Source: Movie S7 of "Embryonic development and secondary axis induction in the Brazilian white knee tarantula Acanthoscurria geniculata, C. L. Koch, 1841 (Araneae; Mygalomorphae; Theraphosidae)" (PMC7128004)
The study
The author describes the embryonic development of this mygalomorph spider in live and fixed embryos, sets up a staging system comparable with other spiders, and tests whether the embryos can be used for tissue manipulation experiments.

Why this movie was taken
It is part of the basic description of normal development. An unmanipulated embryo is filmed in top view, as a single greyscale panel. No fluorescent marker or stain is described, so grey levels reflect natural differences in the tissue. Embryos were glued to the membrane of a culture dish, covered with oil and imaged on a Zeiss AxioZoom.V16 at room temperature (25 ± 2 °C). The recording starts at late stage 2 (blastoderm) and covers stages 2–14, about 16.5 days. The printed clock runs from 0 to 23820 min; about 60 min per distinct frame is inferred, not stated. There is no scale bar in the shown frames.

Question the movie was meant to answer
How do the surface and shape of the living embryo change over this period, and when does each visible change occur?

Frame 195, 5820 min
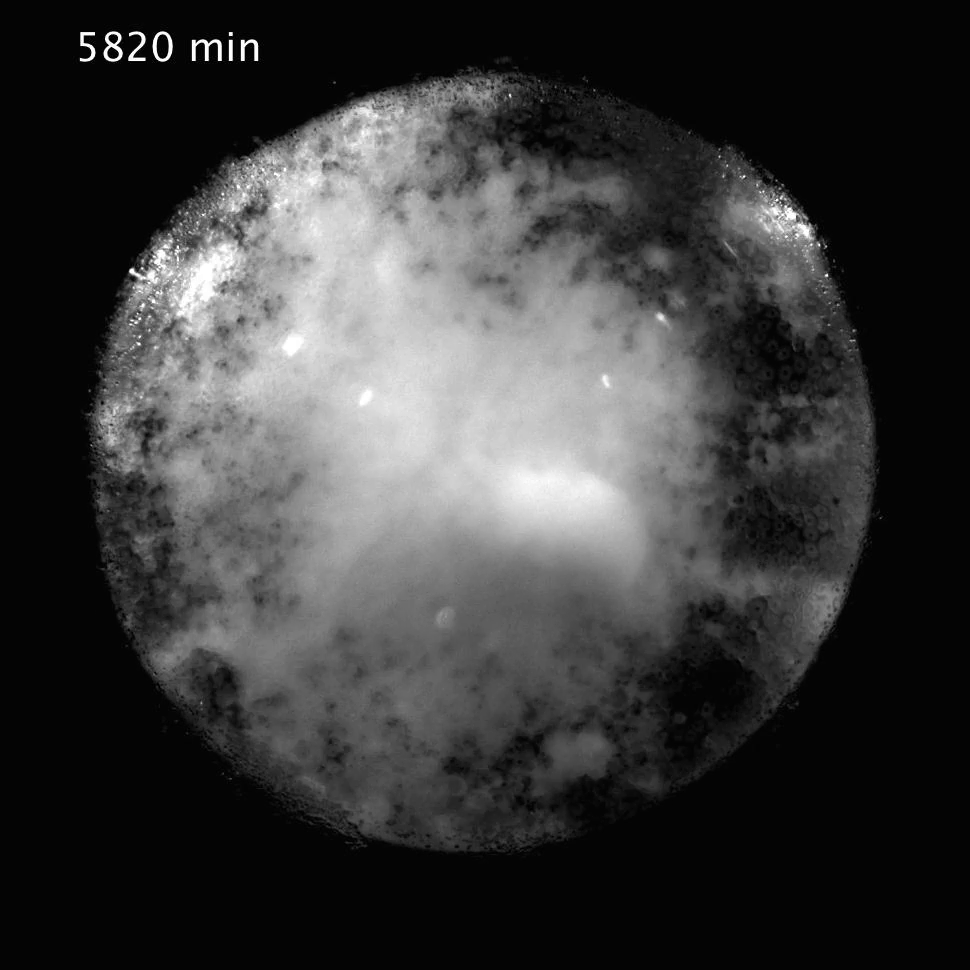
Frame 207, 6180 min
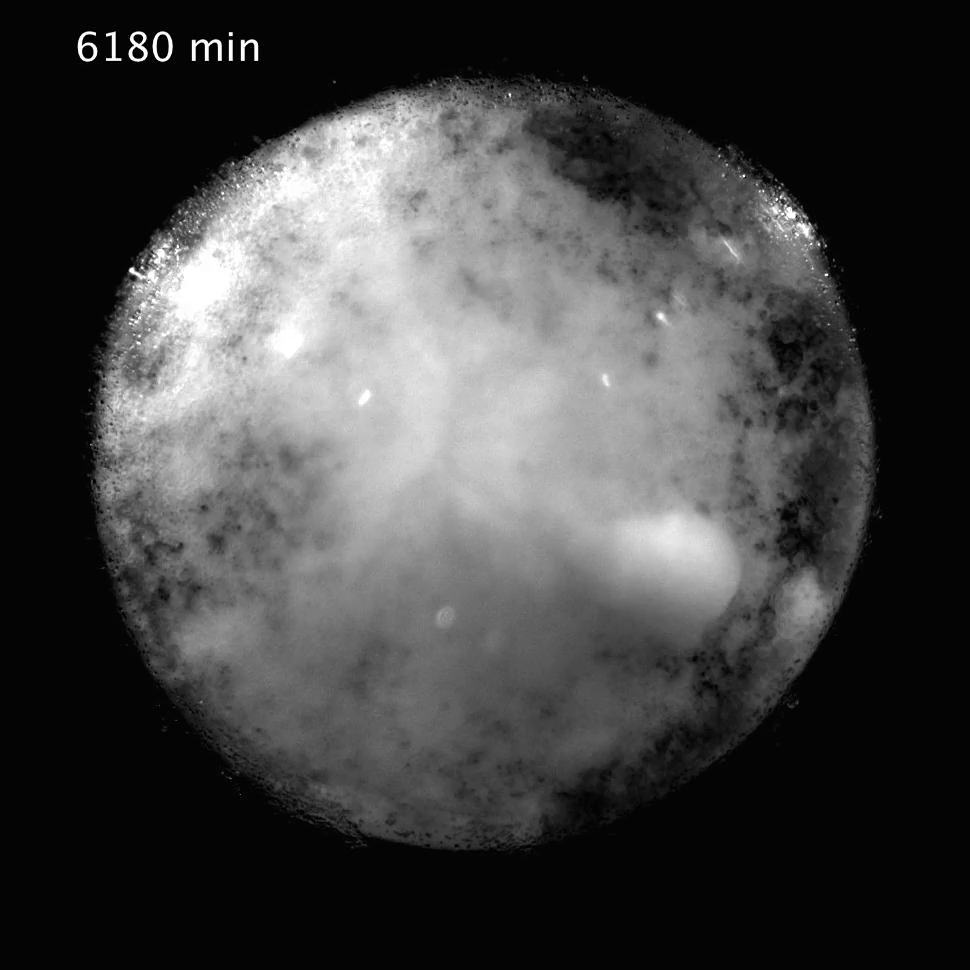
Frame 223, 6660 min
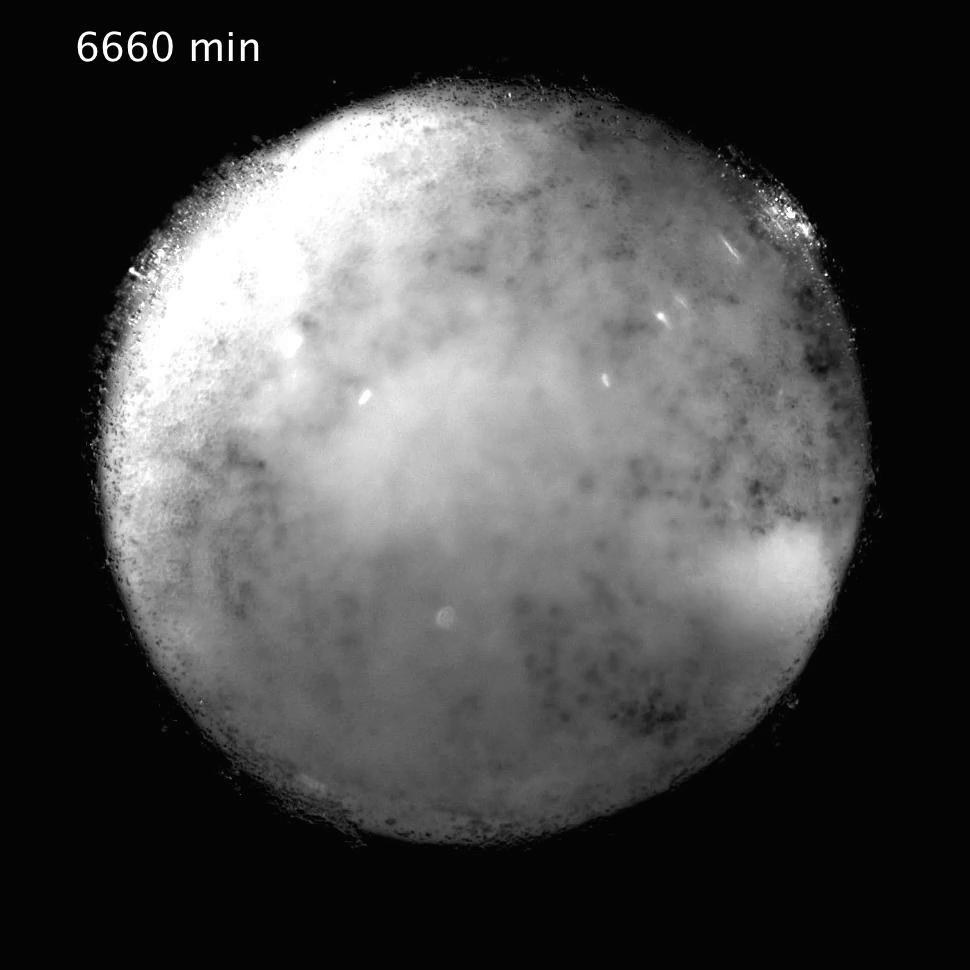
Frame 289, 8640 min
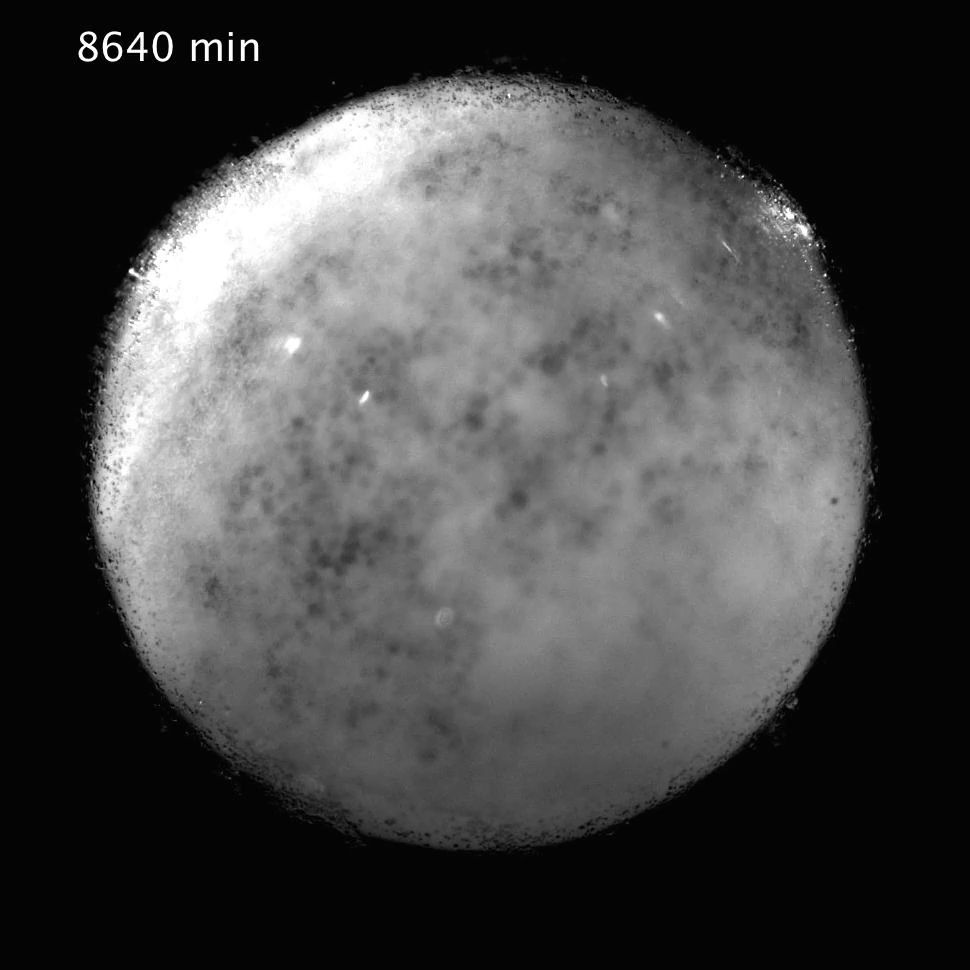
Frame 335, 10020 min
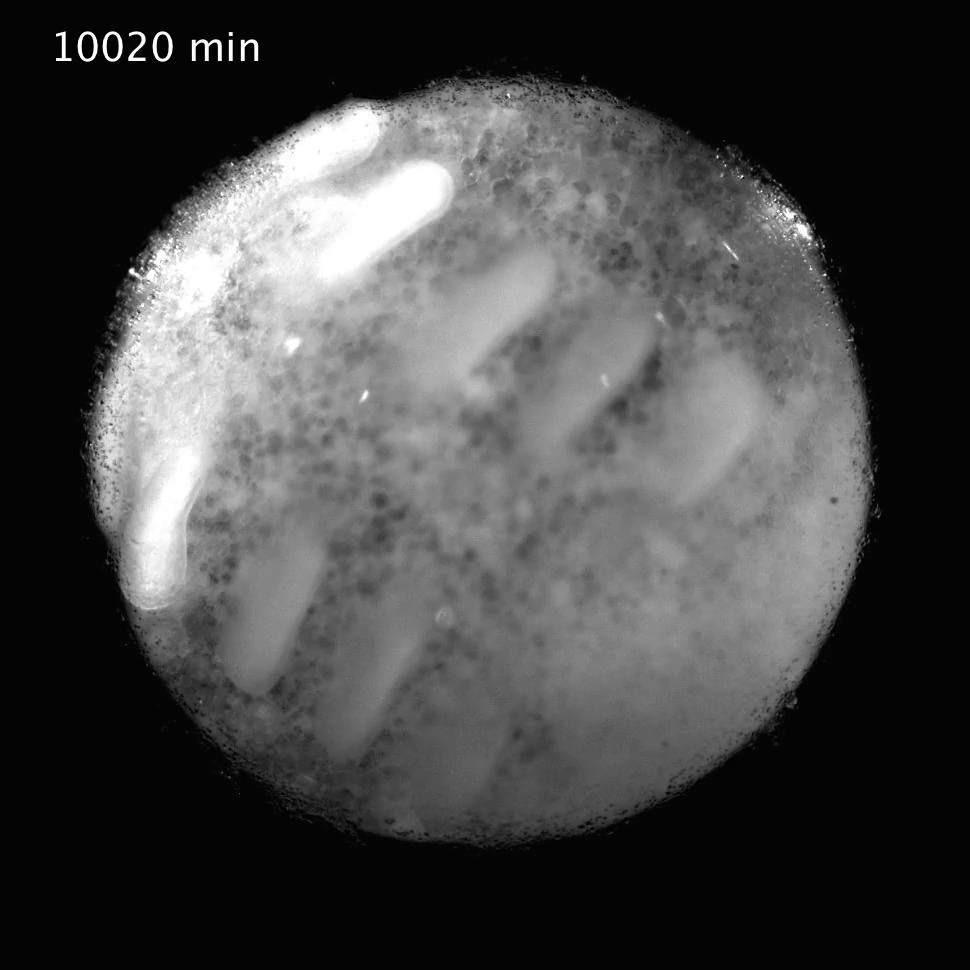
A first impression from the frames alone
The ventral midline forms nearly parallel to the path the cumulus-like thickening took two to three days earlier. Seen: the compact thickening travels in one steady direction to the egg edge (about 5520-6780 min). When paired blocks appear (9480-10020 min), the gap between the rows runs along roughly the same line, off by perhaps 10-25 degrees by eye. The end later identified as head lies opposite the side where the thickening vanished. Known: in Parasteatoda the cumulus sets the dorsal side of the opening disc, and the disc centre becomes caudal, so path and midline should align. Inference: the travelling mass may fix the body axis in this mygalomorph too. The notes stopped using this flank as an axis reference because the tissue shifted afterwards, but a roll along the same line would preserve the alignment.

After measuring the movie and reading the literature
Cumulus path roughly predicts tarantula's body midline
In all three tarantula embryos measured (one of one in this species, two of two in a relative), the midline formed roughly along the path a small migrating cell mass, the cumulus, had taken earlier, with the tail end on the side it travelled to, as the source paper's own axis drawing and graft experiments lead one to expect.

A spider embryo starts as a radially symmetric disc. In this tarantula movie a bright compact mass leaves the central thickening and moves to one edge of the egg; two to three days later paired leg buds appear. The first reader saw the midline between the buds lying close to the earlier path and suggested that the mass fixes the body axis.

What cannot be tested comes first. One unmanipulated embryo of this species is measurable, and watching cannot show cause. No ablation in the tarantula is reported in the text read.

The alignment is real but loose. From 5640 to 6540 min the mass follows one great circle on the egg. The midpoints of four leg pairs lie on another. Their planes differ by 14-15 degrees for that stretch and 18-19 degrees for the whole path. The mass ends beyond leg 4, on the tail side, with the head opposite.

Three results go against the reader's wording. After 6540 min the mass turns about 15 degrees along the limb, away from the later midline. Measured flat, the whole path is about 27 degrees off. The surface then rolls by about 37 degrees, or 28 by a second estimate; carrying the path through the larger roll loosens the match to 21-26 degrees. So a roll did happen, nearly along the midline, and it did not create the alignment.

Both embryos of the related B. albopilosum show the same polarity, with plane mismatches of 11 and 14-18 degrees, although one automatic track of the second embryo is 32 degrees off when measured flat. That makes 3 of 3 embryos in two species. The side-view movie gives only a legend statement of the same polarity.

The explanation is ordinary spider development. The mass is the cumulus; the paper labels it, the dorsal field and the caudal lobe in stills of this movie, and shows BMP signalling around it and the dorsal field opening on one side. Fig. 10a draws cumulus, opposite head and germ band on one line. Cause was tested by the author: grafting a second cumulus gave 12 embryos with full or partial second axes against none in over 100 siblings, and BMP4 beads duplicated axes in 85% of 40. In Parasteatoda, embryos lacking the cumulus stay radial.

The observation holds in its main part and the interpretation is supported, but both are in the source paper. Only angles, a late turn and a roll remain, from one embryo. A cue that chooses the cumulus's direction is not addressed.

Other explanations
1) Chance. Against: 3 of 3 embryos within about 20 deg by plane angle with the right polarity; for independent random directions about (0.11)^3, roughly 0.001 (inference). With reading error some could lie near 28 deg, which weakens but does not remove this. About 1%.

2) The later tissue roll produced the alignment. Against: undoing the roll's effect changes the mismatch from 15-19 to 21-26 deg; it does not create the match. For: the mismatch is smaller without the correction, and roll size is uncertain (28-37 deg). About 3%.

3) An earlier asymmetry sets both cumulus direction and midline, the cumulus only following. For: not excluded by this movie. Against: grafted cumulus or BMP4 alone induces an extra axis. About 3% as sole explanation; open as an upstream cue.

4) Glare or limb foreshortening. The straight track is smooth to 0.6 deg and survives spherical correction and jitter. The late turn, near the limb where the mass spreads, is the part most open to artefact.

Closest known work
Nearest: PMC7128004 (source; opened). Same species and movie, same relation drawn in Fig. 10a, cause tested by graft and bead. Left as new: only the numbers (angle, late turn, roll) from one embryo, plus two angles in B. albopilosum. PMC5574703 (opened, passages): Parasteatoda; cumulus breaks radial symmetry and induces the dorsoventral axis, embryos lacking it stay radial; cites Holm 1952 for transplants; an araneomorph, no angle in the passages read. PMC4982120 (opened, passages): disc centre is posterior, rim anterior, cumulus needed for dorsoventral polarity; Parasteatoda. PMC9411422 (opened, passages): model paper, same sequence; cites Akiyama-Oda & Oda 2010, 'Cell migration that orients the dorsoventral axis', not opened. PMC4618530 (search only, not opened): gastrulation in other spiders.

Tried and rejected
Blob peaks in frames 179-187 and 201 sat on other patches and were dropped. The automatic track of the right B. albopilosum embryo jumped between patches; six selected points gave a plane mismatch of 18 deg but a flat mismatch of 32 deg, and the hand-read line gave 14 and 16.5 deg, so that embryo is the weaker of the two. Movie S1 rejected (ends at stage 6). Movie S9 not measured: cumulus hard to see in side view. Roll as the source of the alignment: tested, rejected. Steady direction to the edge: rejected for 6540-6900 min.

